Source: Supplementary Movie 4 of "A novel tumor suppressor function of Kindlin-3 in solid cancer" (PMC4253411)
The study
Kindlin-3 is a cytoplasmic protein that binds integrins, the receptors linking cells to the extracellular matrix. The authors change its level in human tumour cell lines and examine how the cells behave.

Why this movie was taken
SKMEL28 human melanoma cells expressing a short hairpin RNA against Kindlin-3 were filmed live during adhesion. A separate movie shows control cells. This is a single greyscale panel that looks like phase contrast (not stated), with no fluorescent marker visible. A Nikon BioStation IM was used, stated as one frame every 3 min for 24 h; the file has only about 196 distinct frames, so the span shown is uncertain. For related actin movies, imaging began 30 min after plating; whether this applies here is not stated. No clock or scale bar.

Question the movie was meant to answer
How do the shape, attachment and position of Kindlin-3 shRNA cells change, or not, over time during adhesion?

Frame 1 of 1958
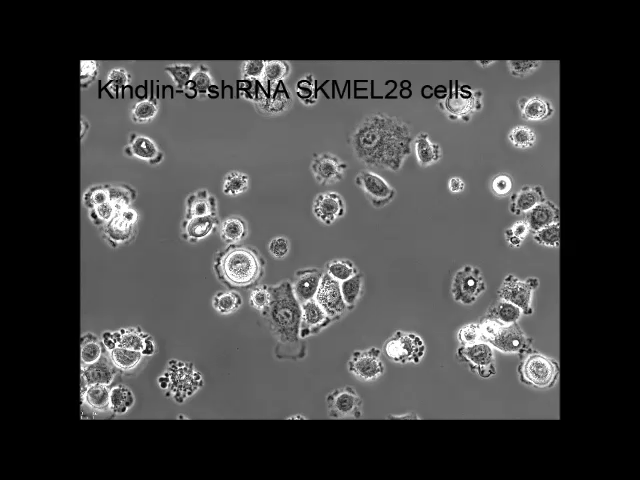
These human melanoma cells are settling onto a surface, which they do by turning integrin binding into mechanical grip. In other cells, kindlins and talin bind the cytoplasmic tails of β-integrins, favouring ligand binding and linking the receptors to actin. Actin polymerisation then pushes out a lamellipodium, new adhesions hold it, and myosin tension resists or reshapes the spreading cell. The shRNA is meant to lower Kindlin-3, so the film tests how well attachment, spreading and movement proceed with less of it; other kindlins, probably Kindlin-2, may still support integrins.

The population is caught at mixed stages of adhesion. A few cells are still round and thick, with a strong phase halo, so they are barely spread. Many more have a compact body ringed by dark, rounded bulges, probably blebs, where pressure pushes membrane away from the actin cortex. Blebbing is common in early spreading but also occurs in dying cells, and one frame cannot separate these. Other cells have already flattened: a large, thin cell shows its nucleus, and one at the edge of the central cluster extends a broad, smooth sheet resembling a lamellipodium. Several cells adjoin in islands, so neighbours may also influence their shape. Knockdown has therefore not abolished spreading in every cell, but its effect cannot be judged without the control.

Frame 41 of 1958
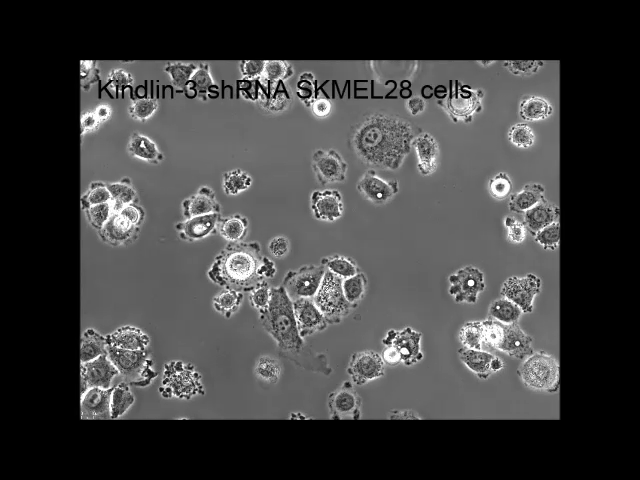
The knockdown melanoma cells are still turning contact into spread area, over perhaps 12 minutes if each distinct exposure is 3 min apart. In the left-hand island, rounded cells lose their halos and flatten into dark, close-fitting neighbours; the thick cell at the lower right also thins. Integrin adhesions probably hold each advance while actin pushes the edge outward, so enough adhesion machinery remains for this.

The large round cell beside the central cluster first swells two big, opposite blebs, then gains a wider thin skirt studded with many small ones. Its body stays thick, so the margin spreads first. Blebs that change while cells spread favour dynamic cortical blebbing over death in those cells, though the heavily blebbed cell at lower left has not clearly spread.

The cluster's edge cell lengthens as its thin lamellipodium advances and swings sideways. New rounded cells appear, probably late settlers, and a small one moves against an elongated neighbour, suggesting weak attachment.

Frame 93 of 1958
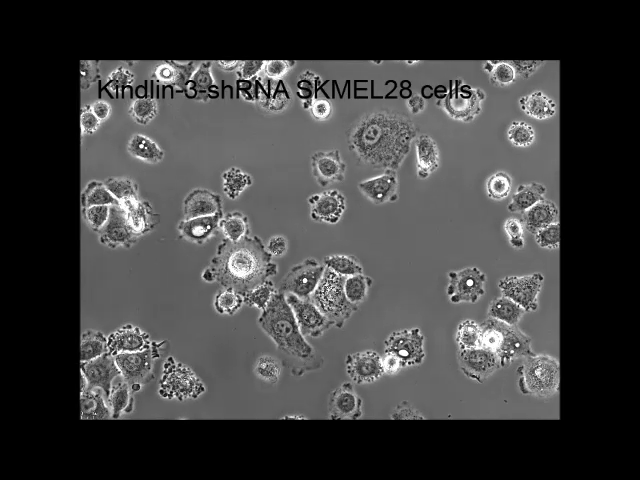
The knockdown melanoma cells keep spreading, but by trial and error: weakly held protrusions are withdrawn while anchored margins persist, over perhaps 15 minutes. The large cell beside the central cluster shows this best. Its left-hand bleb balloons into a smooth sphere, turns lumpy and then shrinks back, as expected if actin and myosin rebuild a cortex under the detached membrane. Meanwhile its thin skirt broadens and the dome over its nucleus loses much of its halo, so body flattening now follows the margin.

The cluster's edge cell narrows its long protrusion to a dark-tipped process, pulls it back, then opens a broader sheet nearer the body. Adhesions at that tip probably failed to hold, though such retraction is also normal in cells with full Kindlin-3.

Fine spikes appear at the edges of both left-hand islands, either filopodia or retraction fibres. The heavily blebbed cell at lower left becomes wedge-shaped and somewhat broader, making death less likely there too.

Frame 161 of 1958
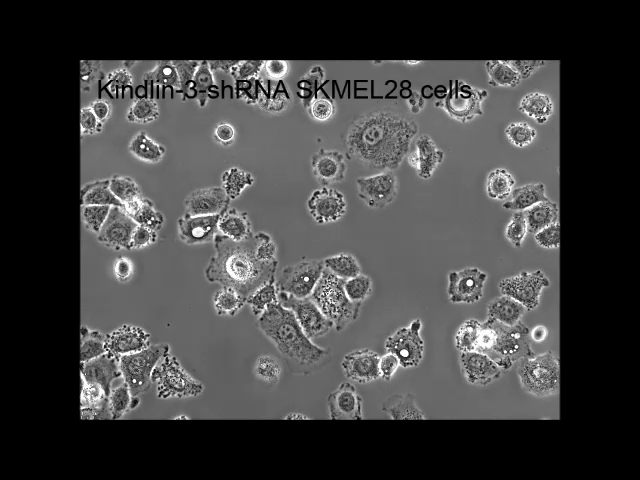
The knockdown melanoma cells continue to flatten while new ones land, over perhaps 20 minutes. Three bright, round cells appear on bare substrate, so some of the mixed staging probably reflects arrival time rather than Kindlin-3 loss. The cells seen earlier move on: at the right, a haloed sphere becomes a blebbing disc, and the small thick cell beside the neighbouring island flattens against it.

In the left-hand island, a thick bright mass resolves into separate cells, the lowest spreading until its nucleus shows. They were probably piled up and are now finding substrate, though a division cannot be excluded.

The large cell beside the central cluster replaces its lumpy left margin with a smoother sheet, suggesting actin-driven spreading is overtaking blebbing there. Its skirt now overlaps the small round neighbour; a bulge between them swells and vanishes, its owner unclear.

The upper cell of the nearby pair sends a lumpy process to touch a blebbing cell, then withdraws most of it while its body flattens. Contact alone evidently did not stabilise that protrusion.

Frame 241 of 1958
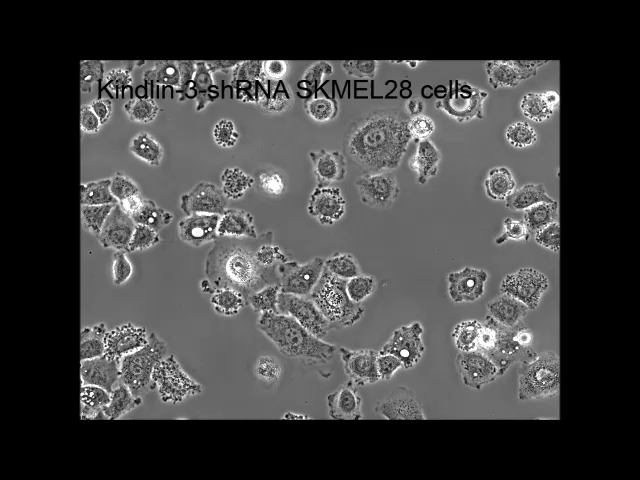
The melanoma cells pass from round to spread at a much steadier pace than any single protrusion, over perhaps 24 minutes. A small sphere on bare substrate changes little at first, then within a few exposures becomes a dark disc ringed by blebs; another elongates into a smooth teardrop without visible blebbing. Blebbing is therefore a common route into spreading here, but not an obligatory one. Fresh bright cells still arrive, one against the large flat cell.

Anchorage is also reversible. The small cell that had flattened against the right-hand island thickens and brightens, then sits contracted with a stubby process, probably because myosin tension exceeded its adhesions. Kindlin-3 loss could favour this, but so could early division or damage.

Elsewhere grip wins: the blebbing cell beside the left-central pair flattens into a polygon, and the large cell's skirt reaches the central cluster. Where that skirt overlaps the small round neighbour, a dark bulge swells and collapses twice. It could be a bleb with a cortex that fails and is rebuilt, or a ruffle of the large cell's free edge, since phase contrast does not show which cell owns it.

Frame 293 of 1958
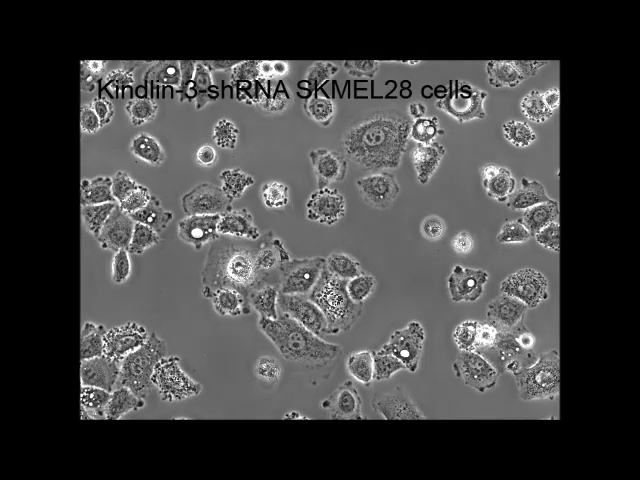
The knockdown melanoma cells show that lost grip can be regained, over perhaps 15 minutes. The small cell that had contracted against the right-hand island drops its halo early and refills its corner as a flat wedge, arguing against lethal damage or division and for reversible tension outrunning adhesion. Meanwhile the left cell of the lower trio contracts to a smooth, bright-edged body within the last few minutes while its middle neighbour spreads. It could be losing grip or starting to round for mitosis, and the smooth, unblebbed outline fits the second at least as well.

The bright cell beside the left-central pair briefly casts a thin veil, loses it, then rings itself with dark blebs. Sheets and blebs therefore alternate, probably as actin protrusion and cortical contraction trade dominance. The left island's thick cell also flattens. The dark structure beside the large cell's small neighbour now lengthens into a folded sheet edge, probably the large cell's ruffle, since the neighbour stays compact.

Fresh spheres keep landing on bare substrate. At the top edge, a bright sphere that had kept its form through the previous interval is replaced between two exposures by two smaller spheres, so it has probably divided.

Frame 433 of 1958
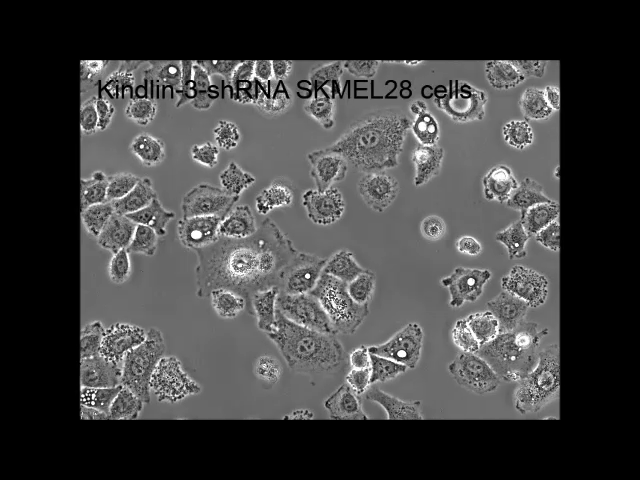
A knockdown melanoma cell divides while its neighbours keep spreading, over perhaps 42 minutes. The left cell of the lower trio completes its rounding into a bright sphere, holds that shape for several exposures, then splits within about 7 minutes into two blebbing daughters, which begin flattening against the middle cell. Contraction to splitting takes about 25 minutes, so this was mitotic rounding, when adhesions are remodelled and cortical tension rises, rather than failed grip. Kindlin-3 shRNA has not blocked division or early respreading here. The paired spheres at the top edge also lose their halos and flatten side by side, strengthening that division reading.

The left island's cells lose most of their blebs and fit into smooth polygons, while the large cell's sheet smooths and reaches the left-central pair. Adhesion remains uneven: the right-hand island's wedge cell pulls in, briefly leaving branched strands, probably retraction fibres, and becomes star-shaped. One isolated sphere never spreads, while its neighbour blebs, elongates and rounds again.

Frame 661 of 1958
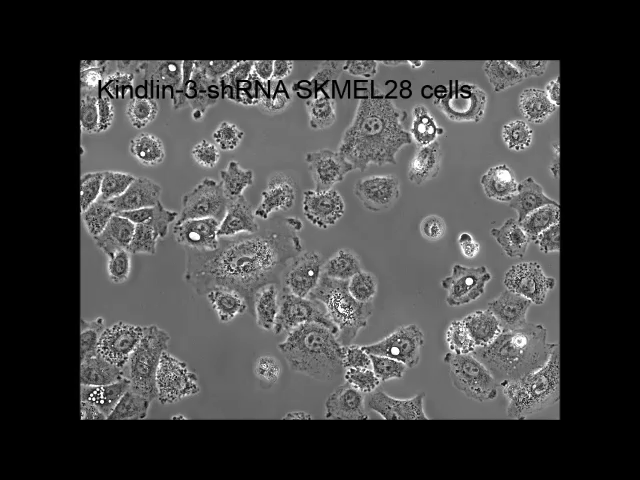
The knockdown melanoma cells shift from settling to rearranging their grip, over perhaps 70 minutes. The large flat cell near the top draws in its long left-hand tail while its body and nucleus move upward, as expected when front protrusion is coupled to rear release. The central cluster's edge cell likewise gives up its upper-left attachments and keeps a broad lower sheet. Coordinated adhesion turnover is therefore still possible in these cells, though its efficiency needs the control.

The large cell's thick perinuclear dome spreads outward and takes in the small granular neighbour its skirt had already overlapped. The neighbour scarcely moves; the dome's rim reaches it, their shared boundary fades, and its round outline is lost in one low, granular oval by the end. It may lie flattened above or below the large cell, or have been engulfed or fused; phase contrast cannot say which. Dark folds gather at the large cell's upper-right margin, probably ruffles where the sheet lifts or withdraws.

Both daughters of the dividing cell flatten, still ringed with blebs. The star-shaped cell with a bright vacuole reshapes its corners but stays put. The neighbouring sphere remains unspread, and the small cell beside it shrinks to a bright body with one large bleb, leaving weak adhesion or injury unresolved.

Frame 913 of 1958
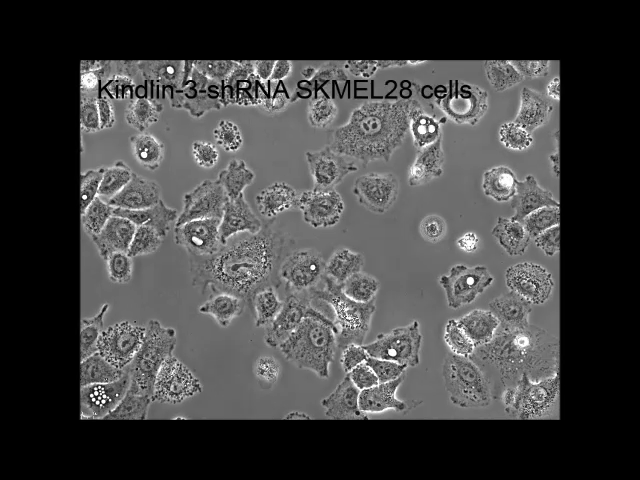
The knockdown melanoma cells are moving from blebbing discs to angular, anchored shapes, over roughly 75 minutes, probably as adhesions gather at corners and actomyosin pulls the edges taut between them. The two daughters near the lower trio lose most of their blebs and become smooth polygons fitted against their neighbours, showing that spreading after division can be completed here. The small cell below the large central one turns star-shaped, and a blebbing disc at the upper right flattens into a broad polygon touching its neighbour.

The large flat cell near the top extends downward, withdraws, then widens sideways while its nucleus ends almost where it began, so active protrusion produces little net movement. The large central cell loses the folds at its upper-right margin as that edge withdraws.

The small isolated cell swaps its large bleb for many small ones, sends out a brief process, then collapses into a shrunken, granular body and stays so, now favouring death, possibly apoptosis. The neighbouring sphere remains unspread.

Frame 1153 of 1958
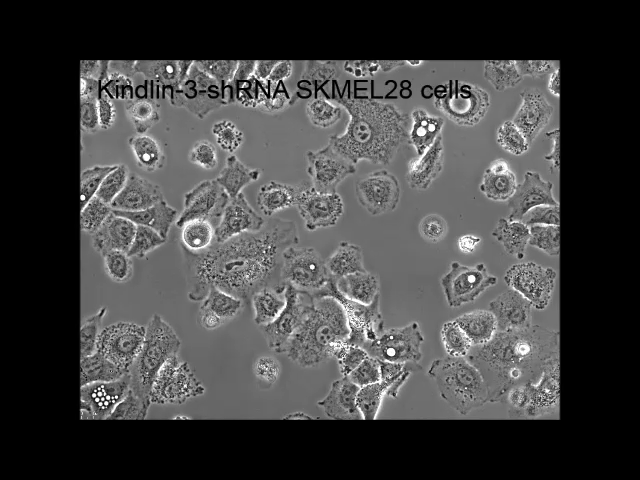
A knockdown melanoma cell abruptly gives up its spread shape while its neighbours keep exchanging territory, over perhaps 70 minutes. The vacuole-bearing cell at the bottom of the left-central island stays flat until the last 12 minutes or so, then becomes a smooth, bright-rimmed sphere. This resembles the earlier dividing cell, so mitotic rounding is likely, but no split is visible yet and detachment remains possible.

The central cluster's edge cell withdraws its pointed lower tail early, then broadens upward and to the right, its nucleus shifting only slightly. Its granular neighbour narrows into a stretched strand, probably still tethered at its ends. Rear release and fresh spreading therefore still work together here.

The large central cell keeps renewing its thin upper-right sheet. Below it, the star-shaped cell loses its left-hand spikes and tucks under that cell's margin; a late granular sphere, possibly weakly attached or dying, appears nearby and drifts against it. The isolated unspread sphere and the shrunken body beside it do not recover.

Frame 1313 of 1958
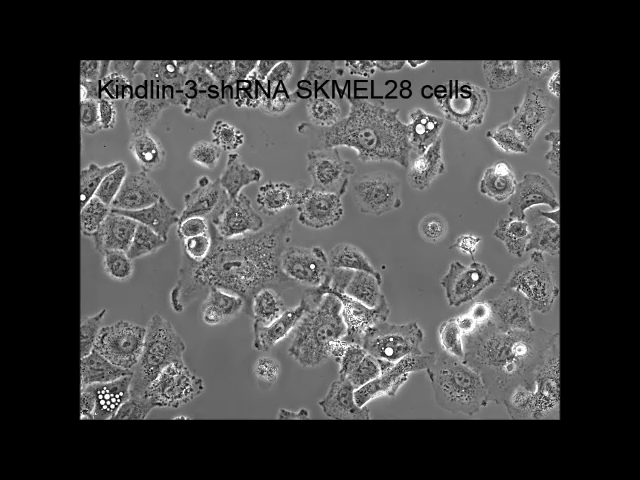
Two knockdown melanoma cells trade adhesion for division, over perhaps 48 minutes. The vacuole-bearing sphere in the left-central island splits a little over a third of the way through, confirming mitotic rounding rather than detachment; its daughters soon lose most of their halo and press together as compact, smoother cells. In the lower-right group, one of a thick, bleb-ringed pair draws in its margin, becomes a bright sphere within about 15 minutes, then passes through a lumpy, blebbing stage into two small spheres. Division is likely, though their fate must exclude fragmentation. In other cells, kindlin-1 and kindlin-2 are almost entirely degraded at mitotic entry, which frees focal adhesions for rounding (PMC9106588). These retractions are therefore a normal adhesion switch and say little about Kindlin-3.

Interphase cells keep exploring: the large central cell's left sheet narrows to a dark-tipped process, the large flat cell near the top pushes out a curled leftward arm, and a lower-cluster cell extends a thin sheet toward its right-hand neighbour.

A persistent thread now joins the shrunken body to the star-shaped cell below, while other short spikes project from the body itself. If the body made the thread too, it is not inert, although dying cells can also put out string-like protrusions.

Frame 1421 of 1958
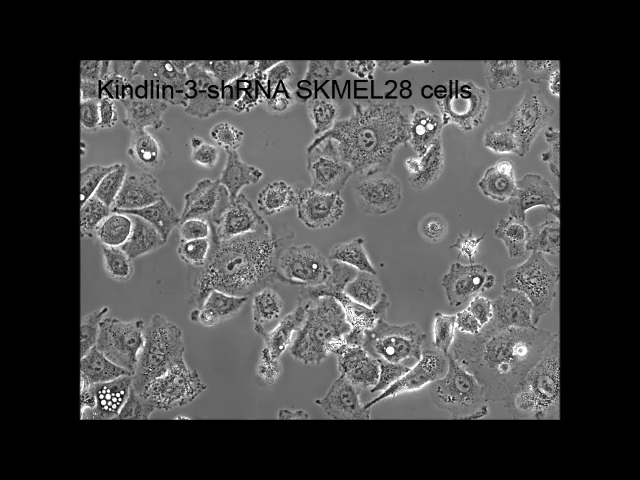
The lower-right group's divided melanoma cell completes its return to adhesion, over perhaps 30 minutes. Its two small spheres lose their strong halos, become ringed with blebs and flatten side by side, so the division reading holds and fragmentation is unlikely. A left-island cell becomes a smooth, bright-rimmed disc within the last few minutes, probably entering mitosis.

The lower cluster's elongated cell shows coordinated crawling: its broad front advances until it meets the right-hand neighbour, the cell body follows, and its rear narrows to a thin tail. Front adhesions must be carrying traction while rear ones yield, so this remains possible under the knockdown. The large central cell instead withdraws its dark-tipped left process, and the large flat cell near the top replaces its curled arm with a thin strand while its nucleus barely moves.

The shrunken body gains several spikes that radiate from it and lengthen over bare substrate, where no retreating edge could have left them. It is probably extending them itself, which weakens my death reading without excluding a dying cell's protrusions.

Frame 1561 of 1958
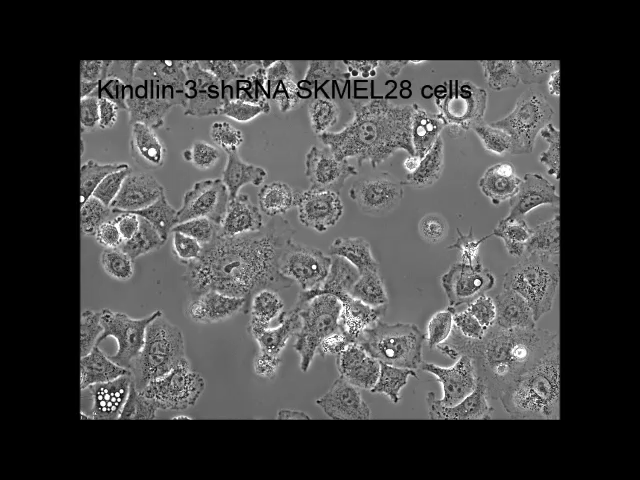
The left island's melanoma cell divides, confirming that its smooth disc was mitotic rounding. It becomes a bright sphere within about 7 minutes, holds that form, then splits just past the middle of this 42-minute interval; its blebbing daughters are already losing their halos. The left-central island's daughters now fill in as smooth, fitted polygons, so post-division spreading repeats under this knockdown.

The lower cluster's crawling cell completes its rear release. Its long tail stays anchored for at least 14 minutes while the front meets the neighbour, then disappears within about 7 minutes as the body becomes compact and respreads into a concave, pointed shape. Stored actomyosin tension probably overcame the last rear adhesions. Concave edges also open in a lower-left cell, suggesting taut cortex spanning separate grips, while a large central-cluster cell narrows to a pointed lower tail.

The shrunken body stays bright, but one of its own spikes extends across open substrate until it touches a right-hand-island cell. Several strands now run down to the star-shaped cell, and the body begins to shift toward it. Active extension is therefore likely, whether or not the cell is healthy.

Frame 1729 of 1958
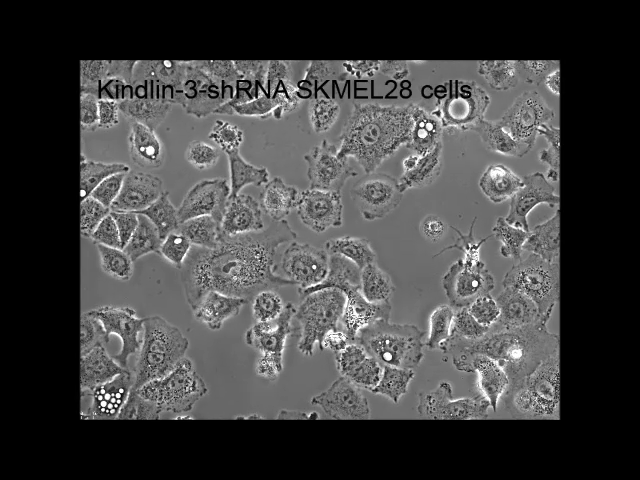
A lower-right melanoma cell turns its shape change into real displacement, over perhaps 50 minutes. The cell with the concave edge first releases its pointed left-hand grip, then its body shifts away from the open substrate onto the large flat cell's margin and ends as a teardrop with a tapered tail. Probably its rear adhesions yielded while grips on the far side took the load, so polarity and detachment can be re-set under this knockdown.

The left island's daughters lose their blebs and fit into smooth polygons roughly halfway through, a further completed return from division to spreading. The large flat cell near the top withdraws its long left arm, with little nuclear movement. The large central cell's right margin becomes concave between two drawn-out points, suggesting tension between surviving adhesions.

The shrunken body's free spikes lengthen outward while the body itself narrows into a bright column drawn down against the star-shaped cell. Retraction fibres would not grow this way. Filopodia, or the microtubule-based microtentacles that detached tumour cells extend (PMC4467435), would fit a living, poorly anchored cell, but apoptotic leukocytes also make string-like protrusions (PMC4490561). Viability stays open. The isolated sphere still has not spread.

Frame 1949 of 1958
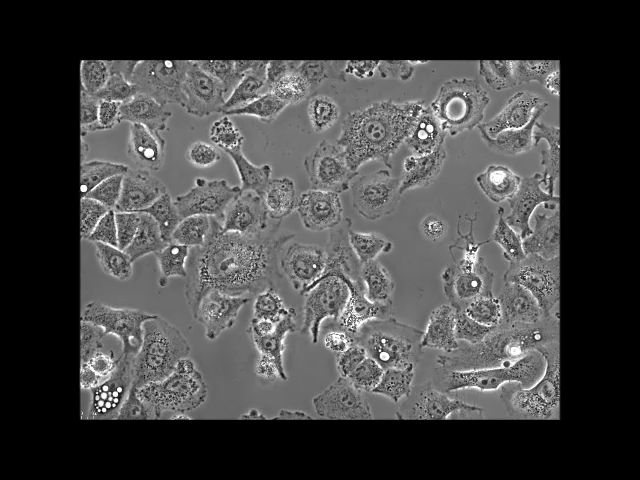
The knockdown melanoma cells are still dividing and re-polarising as the film ends, over perhaps 66 minutes. In the lower-left group, a flat cell becomes a bright sphere about halfway through, within roughly 6 minutes, stays round, and shows two bodies about 18 minutes after rounding. Both are blebbing at the end, so division is likely but respreading is not yet seen.

The lower-right teardrop cell loses its tapered tail early, becomes compact, then stretches sideways beneath the large flat cell with a broad, curved sheet in front. Its earlier polarity was therefore temporary; actin protrusion probably found a new side to lead once the tail adhesion yielded. The narrow thick cell nearby flattens into a polygon, while the central-cluster cell reduces several lower points to one long tail.

The shrunken body's spikes bend and become branched while it stays pressed against the star-shaped cell, and the isolated sphere stays unspread. Knockdown thus permits spreading, polarity and division, but whether it slows or weakens them needs the control.

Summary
These melanoma cells turn contact into grip: protrusions extend, adhesions presumably hold some of them, and actomyosin tension withdraws the rest. At 3 min per distinct exposure, the film spans roughly 10 h; this scale is uncertain, but it makes rounding-to-splitting last a plausible 20-27 min in the four divisions that could be timed. At the start, most cells are round or blebbing discs and cells cover about 41% of the field. By about 1.2 h (frame 241) many have flattened and cover is about 54%, while fresh spheres still land. By about 3.3 h (frame 661, 65%) islands form fitted polygons and a large, thick cell has become a broad sheet. Later, blebs give way in many cells to smooth or angular margins, and some cells crawl, release tails and re-polarise. Others protrude repeatedly while their nuclei barely move.

Division interrupts adhesion. Cells round up, split and respread, usually through a blebbing stage, splitting at about 1.2 and 1.9 h and then at roughly 6, 6.4 and 7.5 h. Another probable division, at about 9.5 h, has not respread by the end. At least two rounded cells or bodies never spread. The field ends more crowded and mostly flat, but with over a fifth of the substrate still bare.

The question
The descriptive question is answered clearly. The shRNA cells mostly change from round or blebbing to flat and polygonal (frames 1, 241, 661). Attachment is dynamic: most cells stay down, but local grips fail and are regained (193-293). Position changes modestly. Some cells crawl or shift (1313-1729), while the large upper cell's nucleus stays close to one place after an early upward move, and an isolated sphere remains unspread (293-1949). Spreading, rear release and division are therefore possible under this shRNA.

The paper's control movie, in the same format with the same number of exposures, sharpens the comparison. Control cells cover about 64% of the field at the start, 85% by frame 241 and 95% by frame 661, and become a near-continuous sheet; knockdown cells reach only about 77%. However, the control starts with roughly twice as many attached cells (about 130 against 70, counted by eye), so cover per cell is not lower in the knockdown at the start, and the relative gain by frame 241 is similar (about 1.3-fold in both). The clearest difference is the number of cells holding on, which fits the supplement's statement that knockdown decreased adhesion, but plating density is not given. Control cells also bleb, so blebbing is not specific to the knockdown; dark, bleb-like margins are more abundant per length of free edge in the knockdown, but display contrast differs and the size of the gap depends on the threshold. One field per condition cannot separate slower spreading from fewer cells. Knockdown level, arrival times and compensation by other kindlins are unknown.

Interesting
First, the vacuole-bearing cell of the left-central island divides unequally for its contents: at frames 1313-1641 one daughter holds the large bright inclusion and the other lacks it. A lower-left cell also holds a cluster of such inclusions (433-1949), and control cells contain some, so they need not reflect the knockdown. They could be vacuoles, macropinosomes or lipid droplets. The unequal inheritance is fairly certain, its meaning is not. Lysosome, dextran and lipid dyes, with daughters tracked, would test it.

Second, the shrunken body grows long spikes, later branched, without spreading, and is drawn down onto a neighbour (1261-1949). The growth outward from the body is clear. It could be a living cell able to protrude but not anchor, with filopodia or microtubule-based microtentacles (PMC4467435), or a dying cell, since apoptotic leukocytes also extend string-like protrusions (PMC4490561). A viability dye with membrane, actin and tubulin labels would decide.

Third, daughters repeatedly bleb before flattening, as many newly settled cells do. Re-adhesion may reuse the initial spreading route, with cortical pressure preceding firm grip. The pattern is convincing, the mechanism a guess. Myosin, actin and paxillin imaging with mild myosin inhibition, in control and knockdown cells, could test it.

Fourth, a small granular cell overlapped by the large central cell loses its outline in that cell's granular centre (281-661). Overlap, fusion or engulfment such as entosis, which loss of matrix adhesion can trigger in other cells (PMC5505699), are all possible, and confidence in any one is low. Differently labelled membranes and optical sections would tell.

